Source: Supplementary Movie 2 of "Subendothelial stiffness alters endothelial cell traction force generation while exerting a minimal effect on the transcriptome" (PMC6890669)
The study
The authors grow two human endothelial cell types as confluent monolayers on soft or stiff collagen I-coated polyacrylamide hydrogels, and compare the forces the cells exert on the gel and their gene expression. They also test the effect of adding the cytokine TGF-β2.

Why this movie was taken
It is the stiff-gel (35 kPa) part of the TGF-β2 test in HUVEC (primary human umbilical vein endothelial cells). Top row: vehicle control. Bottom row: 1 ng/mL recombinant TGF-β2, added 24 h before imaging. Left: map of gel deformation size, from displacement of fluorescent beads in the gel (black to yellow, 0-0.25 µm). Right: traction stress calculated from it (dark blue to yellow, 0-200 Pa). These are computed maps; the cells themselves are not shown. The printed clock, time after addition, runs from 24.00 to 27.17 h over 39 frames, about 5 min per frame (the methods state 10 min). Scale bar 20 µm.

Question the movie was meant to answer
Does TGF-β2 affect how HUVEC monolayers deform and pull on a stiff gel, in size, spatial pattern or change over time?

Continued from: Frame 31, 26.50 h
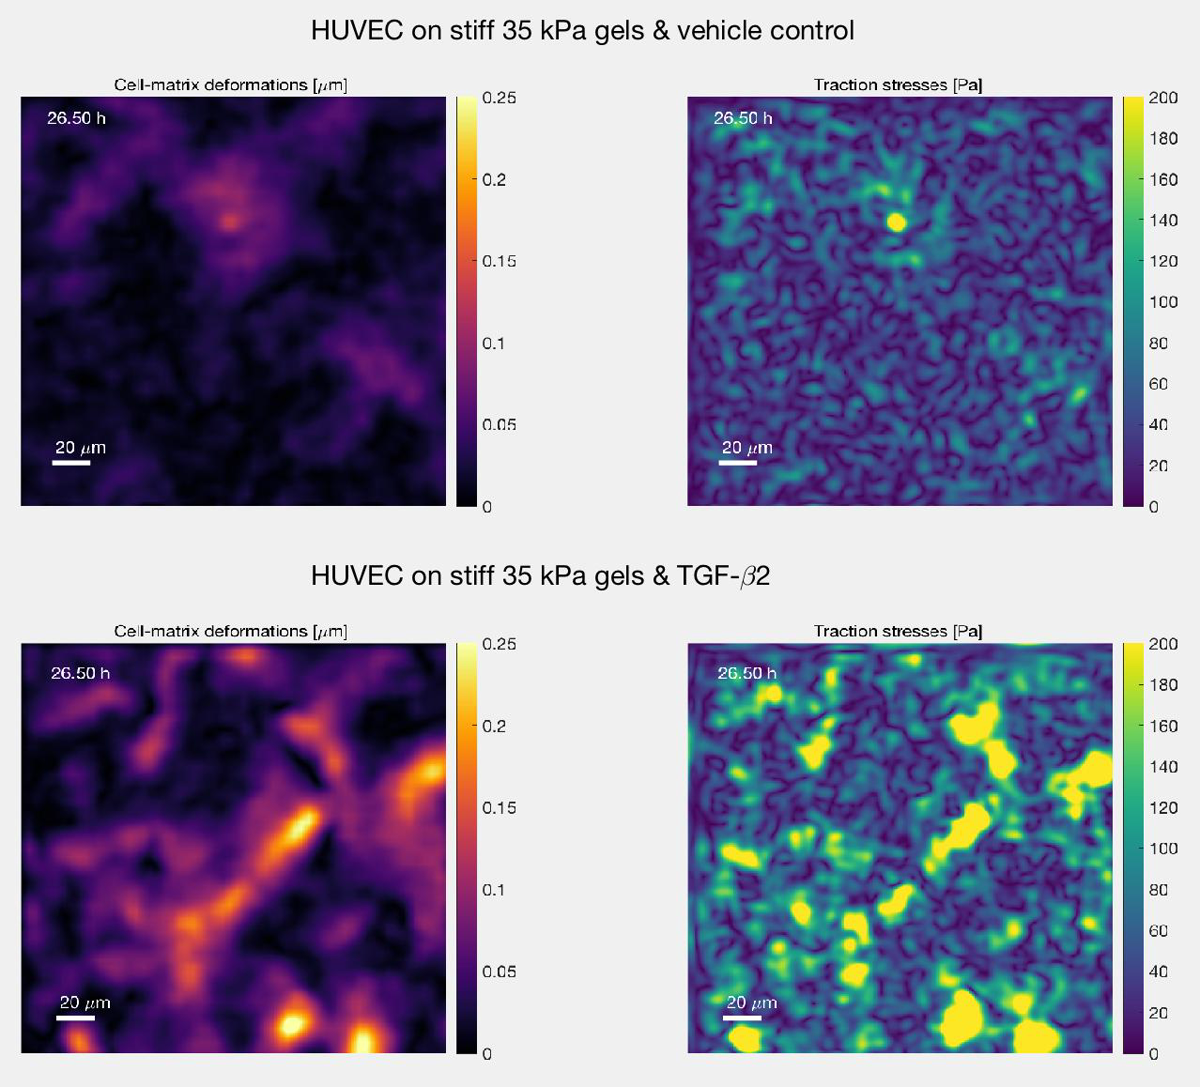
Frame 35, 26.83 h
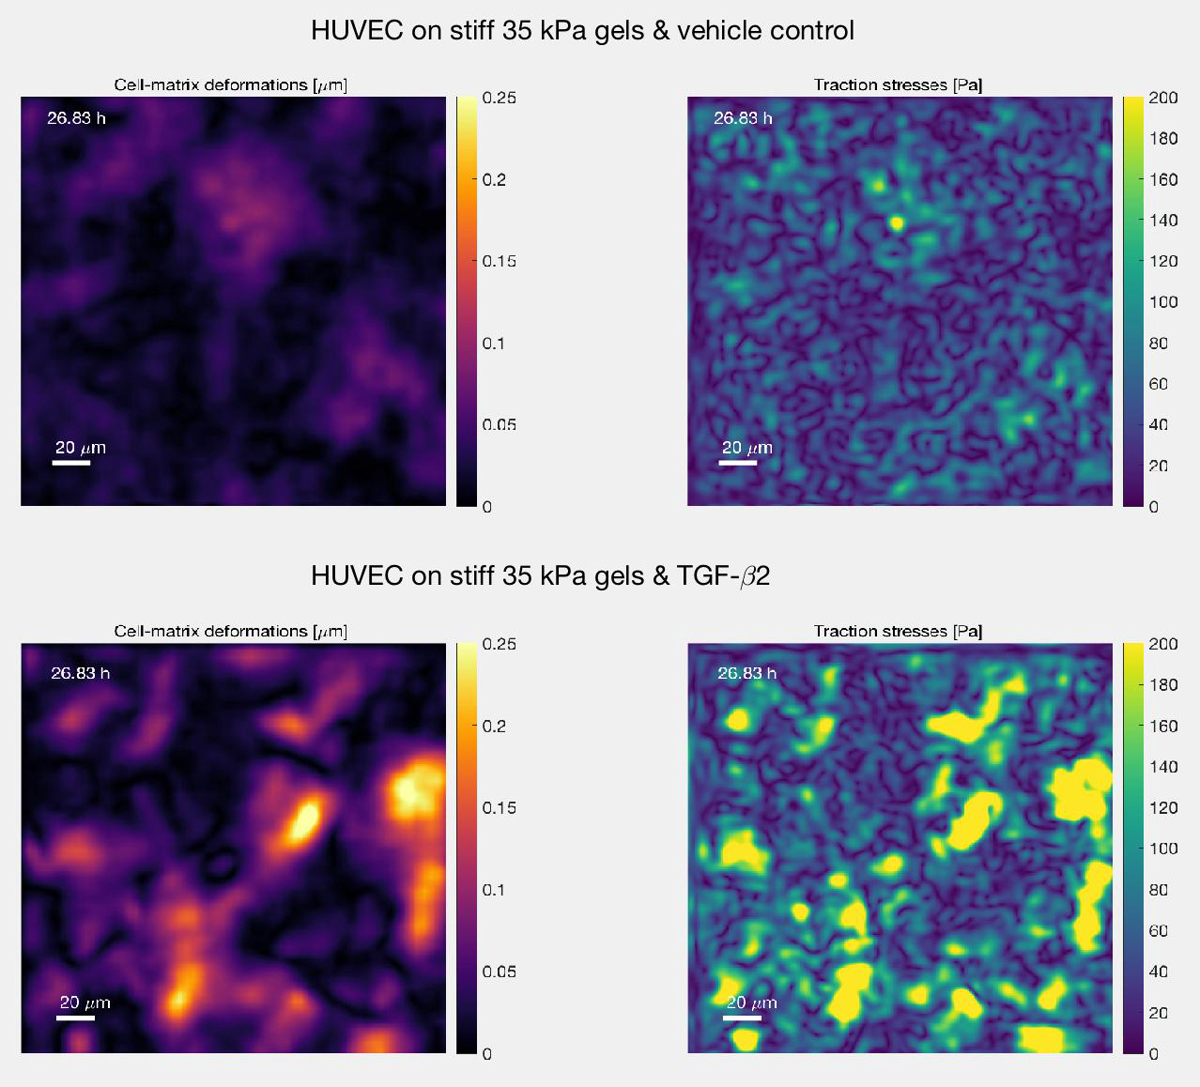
The TGF-β2-treated cells complete in displacement the split already seen in traction, turning the long central line into two compact sites, and shift strong grip elsewhere. Its middle stretch falls from roughly 0.16 to 0.11 µm and its remaining bridging traction shrinks, while the far end stays saturated. Beyond the opposite end, a branch condenses from about 0.15 to over 0.2 µm. Middle adhesions are probably unloading as the ends keep theirs, so the line may have joined separate contractile units rather than one continuous bundle.

One edge site broadens into saturation, and from about 26.67 h an elongated site beside it climbs to about 0.2 µm. Two previously saturated sites elsewhere relax to about 0.16-0.18 µm, more than half of it within the first ten minutes. Gains exceed losses: about 7% of the field now pulls near or above 200 Pa, more than at the start. Local contraction therefore turns over while overall pulling strengthens.

In control cells, the broad patch holds, and the pinpoint within it shrinks in place as its displacement falls from about 0.12 to 0.10 µm. Either an unloading adhesion or a tracking error varying at a fixed spot would look like this.

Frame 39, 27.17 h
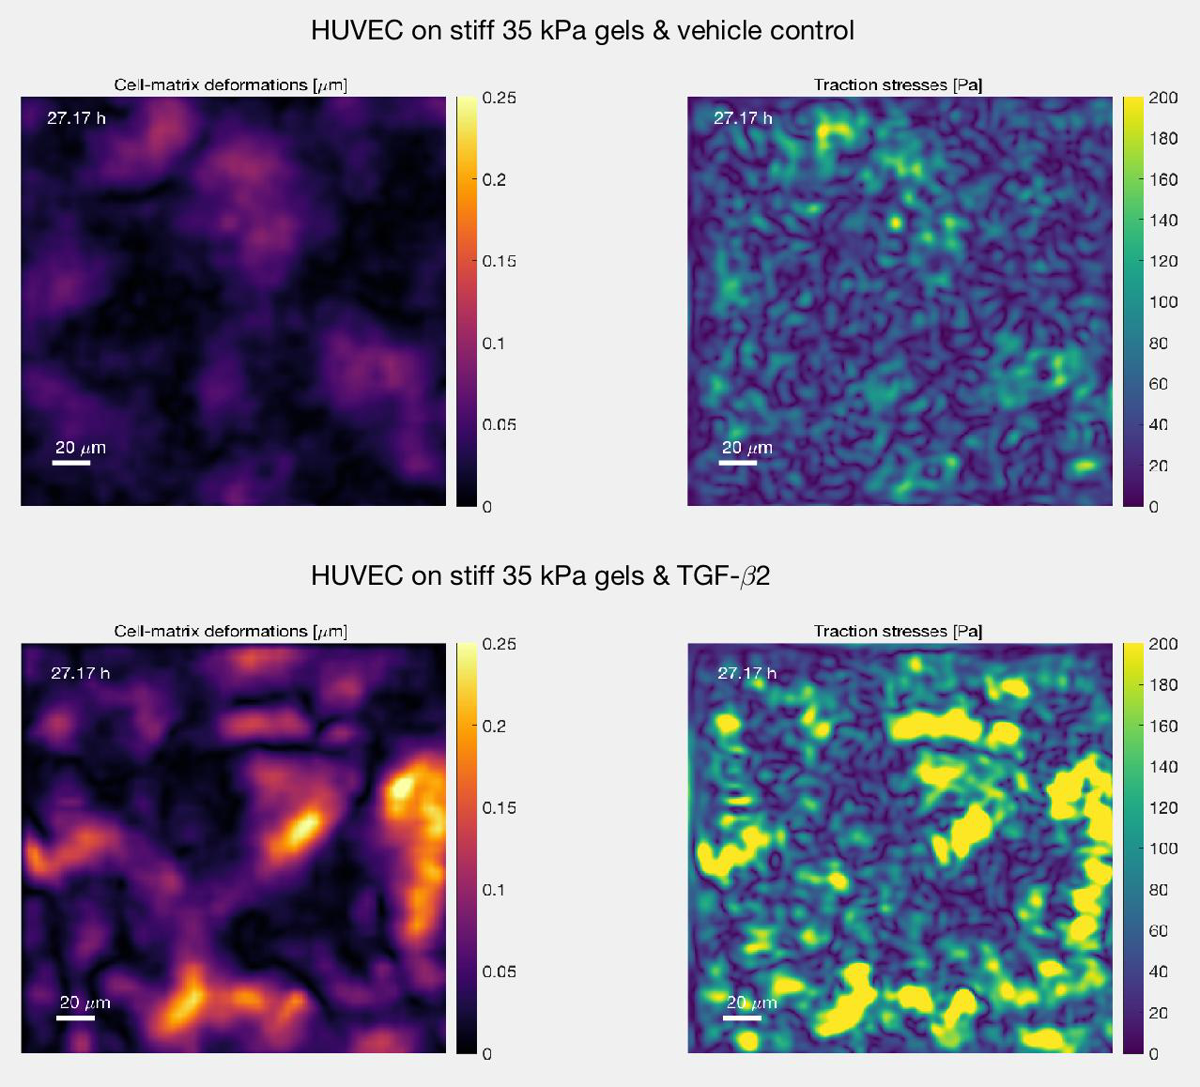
The TGF-β2-treated cells end the recording pulling over the widest area yet, around rearranged anchor points: about 8% of the field is near or above 200 Pa, against 6% at 24 h. The central line finishes dividing: its former middle falls from about 0.11 µm to below 0.08, while the far end dips to roughly 0.22 and recovers near 0.25. Across the still band, the facing site flattens into a bar about 45 µm long as a 200 Pa cluster strengthens on the opposite side. Such paired change fits opposing adhesions sharing tension, within one cell or across a junction, though pull direction remains unknown. The condensed branch saturates from 26.92 to 27.08 h, then eases as its flank strengthens, and the two edge sites merge into one band, from about 0.2 µm to saturation.

Control cells load a new cluster to nearly 200 Pa from 27.08 h, with displacement reaching about 0.11 µm. Their broad faint patch is still present, so weak but lasting contraction occurs without TGF-β2; the pinpoint persists too.

Over three hours, treated HUVEC pull more strongly and locally, with continual turnover, although one field per condition cannot establish that TGF-β2 causes this.

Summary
HUVEC pull on collagen I through integrin adhesions loaded by actin and myosin II, while junctions balance part of the force between neighbours; these maps show what the gel receives. Control cells pulled weakly from 24.00 to 27.17 h. Faint patches came and went at up to about 0.11 µm, some briefly near 200 Pa, and one broad patch persisted from about 25.7 h. A pinpoint focus reached 0.13 µm, but it was present at 24.00 h, nearly absent at 24.83 h and returned in exactly the same place, so an intermittent tracking error remains possible.

TGF-β2-treated cells kept pulling hard while replacing many of their sites. The initial leader relaxed by 25.67 h, and total pulling passed through a trough near 25.4 h before new sites carried it above its starting level. The central site lengthened, joined a neighbouring site into a line about 100 µm long by 26.08 h, and then divided; its traction had parted in the middle before its displacement did. By 27.17 h strong pull occupied new places, including a long band at the edge. Changes within minutes suggest adhesion turnover or myosin regulation, probably within machinery built earlier.

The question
The movie answers partly. In these fields, TGF-β2-treated cells pull more strongly at every time shown: mean displacement is about twice the control value throughout (0.043-0.057 against 0.021-0.030 µm), and 2-9% of the treated field is near or above 200 Pa, against about 0.1% or less of the control. The treated pattern is patchy, with elongated strong sites among quieter areas. Frames 24.00, 25.42 and 27.17 h show this best. Both monolayers change over time. Treated pulling is not steady: strongly pulled area more than halves by 25.42 h, then more than triples. The companion soft-gel movie ranks the two conditions the same way, with mean traction about 25-28 Pa treated and 13-17 Pa control. Scale saturation hides the true peaks. One field per condition, without a pre-treatment baseline, cannot establish cause or typical size.

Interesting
The far margin of the central treated site advances about 40 µm along its axis between 25.25 and 26.83 h, about 25 µm/h, while its strongest point moves in jumps between fixed spots. HUVEC monolayers on collagen I gels have been measured at about 0.3 µm/min, or 18 µm/h (PMC9900979), so a moving cell could explain the advance; the jumps fit new adhesions loading in turn. Confidence: moderate for the advance, low for the cause. Test: image membrane and paxillin together with traction.

Nearly unmoved bands separate strong treated sites, clearly at 26.50 and 27.17 h. Opposing pulls may cancel there, within one cell or across a junction. Confidence: moderate for opposition, low for a junction. Test: plot displacement vectors with labelled VE-cadherin, then cut the junction by laser.

Treated regions differ greatly in pull. Some cells may respond more, or junctions may balance force unevenly. A full mesenchymal transition is unlikely to be needed: elsewhere, five days of a tenfold higher TGF-β2 dose left HUVEC cobblestone-shaped, with only cardiac actin (ACTC1) raised among the mesenchymal genes tested, although treated endothelial cells formed stress fibres (PMC6387078). Confidence: low. Test: stain the mapped cells for F-actin, phospho-myosin and VE-cadherin, over many fields.

